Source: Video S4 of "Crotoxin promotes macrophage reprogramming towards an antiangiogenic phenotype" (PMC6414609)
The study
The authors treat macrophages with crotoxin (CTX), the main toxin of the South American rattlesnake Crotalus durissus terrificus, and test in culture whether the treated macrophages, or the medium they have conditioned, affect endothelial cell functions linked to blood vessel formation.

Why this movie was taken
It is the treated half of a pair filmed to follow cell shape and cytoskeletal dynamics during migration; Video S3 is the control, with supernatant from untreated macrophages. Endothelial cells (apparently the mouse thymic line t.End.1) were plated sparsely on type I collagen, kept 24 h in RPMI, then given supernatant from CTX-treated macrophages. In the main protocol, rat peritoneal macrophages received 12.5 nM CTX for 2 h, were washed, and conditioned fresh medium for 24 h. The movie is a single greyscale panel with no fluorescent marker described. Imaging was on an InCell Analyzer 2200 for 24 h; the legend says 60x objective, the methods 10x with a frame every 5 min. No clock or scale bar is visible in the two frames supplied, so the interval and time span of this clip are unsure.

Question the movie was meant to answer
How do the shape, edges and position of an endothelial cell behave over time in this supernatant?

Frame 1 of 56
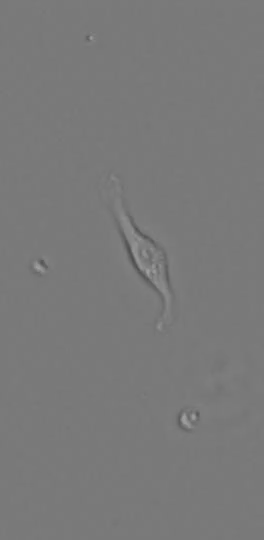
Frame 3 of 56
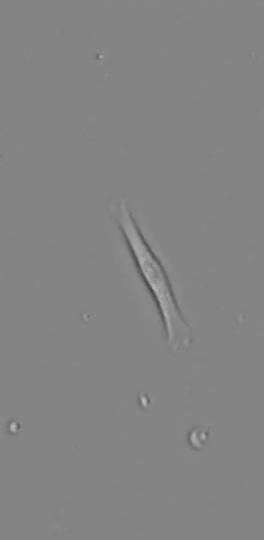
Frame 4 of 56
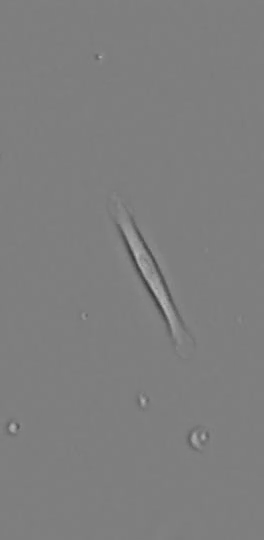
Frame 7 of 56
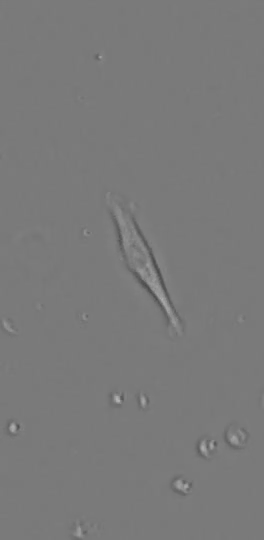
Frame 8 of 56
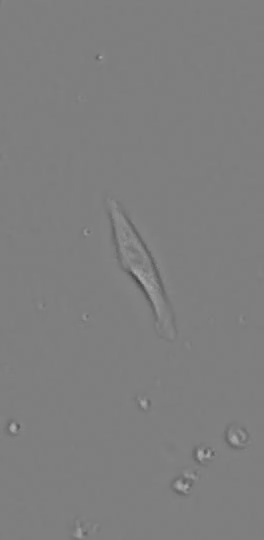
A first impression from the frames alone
The nucleus follows the midpoint of the cell while the cell doubles in length, so its slides along the axis may be re-centring. Frames: by eye, the nucleus stays within a small fraction of cell length of the midpoint between the tips. This holds for the short spindle (frames 1-12), the extended spindle (17-25), the shift toward the rebuilt arm (27-31) and the return (32-36). It moves toward whichever end has recently gained length and goes back when that balance reverses, with deviations in frames 32 and 35. Established knowledge: crawling cells usually keep the nucleus behind the centre, and dynein, microtubules or balanced actomyosin can centre it. Inference: the apparent run in frame 30 could be centring in a nearly symmetric bipolar cell, with no front-rear polarity in the nucleus. This would link long shape to poor travel more directly than weak tail release.

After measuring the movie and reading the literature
Nucleus stays near mid-cell; active centring not shown
In one filmed blood-vessel cell that stretches to more than twice its length, the nucleus stays near the middle, but this is largely what two arms growing outward would give anyway, and the nucleus shows no clear tendency to step back to the middle when it is off centre.

What could not be tested comes first. This is one cell in one movie. The control cell is polygonal and has no two-tip axis, and the other two movies are wound sheets. So neither CTX, nor a motor, nor poor travel can be tied to the pattern.

The nucleus does stay near the middle. While the cell stretches from 161 px to at most 378 px in frames 1-36, the nucleus sits on average 0.499 of the way from the upper tip, range 0.398-0.553, and automated outlines agree. But this is weak evidence of a centring machine. Both tips move outward, 69 and 104 px between frames 12 and 31, while the nucleus shifts 17 px. The midpoint barely wanders (SD 6.9 px), and a motionless nucleus would have been closer to it than the real one (9.5 px).

The nucleus and midpoint do tend to move together: same direction in 8 of 11 overlapping 3-frame windows with a clear midpoint shift. The slide of frames 25-36 is the clearest case. Yet the nucleus does not follow afterwards (2 of 11 next windows). When off centre its next step is toward the midpoint in 11 of 20 cases, close to a coin toss. From frame 3 to 6 it moves 15 px away from a growing arm, and in frames 41-45 away from the midpoint of the old tips. A one-step correction of 0.1 per frame is disfavoured (P 0.026 in frames 1-36, 0.001 in 1-45).

Several results limit this. In frames 18-36 the slope is -0.18, as weak centring would give. Dropping four frames with a poorly visible nucleus gives -0.09 and 8 of 14 steps toward centre. Over a 5-frame horizon, slow centring is not excluded (P 0.16). The nucleus is also tighter to the midpoint than a random walk (p 0.095 in frames 1-36, 0.043 in 1-45). So fast centring is unlikely; slow or weak coupling is open. The reverse order, nucleus first and arms later, is only a hint (p 0.12; p 0.05-0.16).

The source paper tracks nuclei for speed and path length only, and its figures 2, 7 and 10 do not show this. Nucleus-centre coupling in bipolar cells was measured in glioma cells, where it differs between lines. What remains is one endothelial example of a known kind, with an ordinary geometric explanation preferred but its cause inferred.

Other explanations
1. Active re-centring of the nucleus to the tips, about 20%. For: fraction near 0.5, co-movement in 8 of 11 windows, f18-36 slope -0.18, tighter than a random walk in f1-45. Against: return steps 11 of 20, follow-on windows 2 of 11, f3-6 and f41-45 move away, one-step slope near 0. Fast centring unlikely, slow centring open.
2. Nucleus/soma moves first, arms adjust, about 13%. For: midpoint slope on offset +0.18 (f1-36), +0.19 (f1-56, p 0.005 against permuted tips); 5-frame correlation peaks with nucleus 1 frame ahead, r 0.66 (f2-36). Against: tip null p 0.12 (f1-36) and 0.19 (f1-45); the f1-56 value includes the f46 change of lower tip to the new branch; asymmetry p 0.05-0.16 manual, 0.09-0.24 with automated tips.
3. Whole body shifts with nucleus and tips together (common motion), can coexist. For: same-window agreement 21 of 26; r 0.59 with area centroid versus 0.28 with midpoint. Against: centroid contains the nucleus.
4. Marking, focus or drift, about 5%: 4-5 px jitter pushes slopes toward false centring, so it cannot explain their absence; manual nucleus marks are weak in 4 frames.

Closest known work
Nearest: PMC3972233 (opened by passages): bipolar glioma cells on lines; tips, nucleus and centre tracked, relative nuclear position and nucleus-centroid cross-correlation measured; weak coupling in C6, strong in U87; arm-length-dependent dynein model; n=15 in its tracking figure. Same measurement and question. Left as new: only an unconfined endothelial cell on collagen in CTX-macrophage medium, n=1.
PMC9982589 (opened): nucleus-centroid correlation in cells on fibres; coupling lost without IRSp53. Differs in fibres and genetics.
PMC12757058 (opened): HUVEC and macrophages with competing arms on networks; no nuclear centring in passages read.
PMC9395190 (opened): elongated non-migrating fibroblasts move about a central position in 3D matrix.
PMC8371242 (opened): same line, CTX direct; nuclei tracked for speed, distance and directionality.
PMC4079688 (correction to PMC3972233), PMC7295813, PMC7348834: search openings only.

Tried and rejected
Random-walk, fixed-nucleus and simulated-centring nulls; instrumental-variable slopes; 4-5 px jitter; automated outlines; lead-lag profiles at 1, 3 and 5 frames; new-branch tip from f41; dropping poorly visible frames and sub-windows. Sub-windows have 12-21 frames and little power: in f2-18 the 5-frame slope (-0.66) fits anything from 0 to 0.3/frame. Inverse arm growth rejected (r +0.26 per frame, f1-36). No micrometre or hour scale used, because legend and methods disagree.

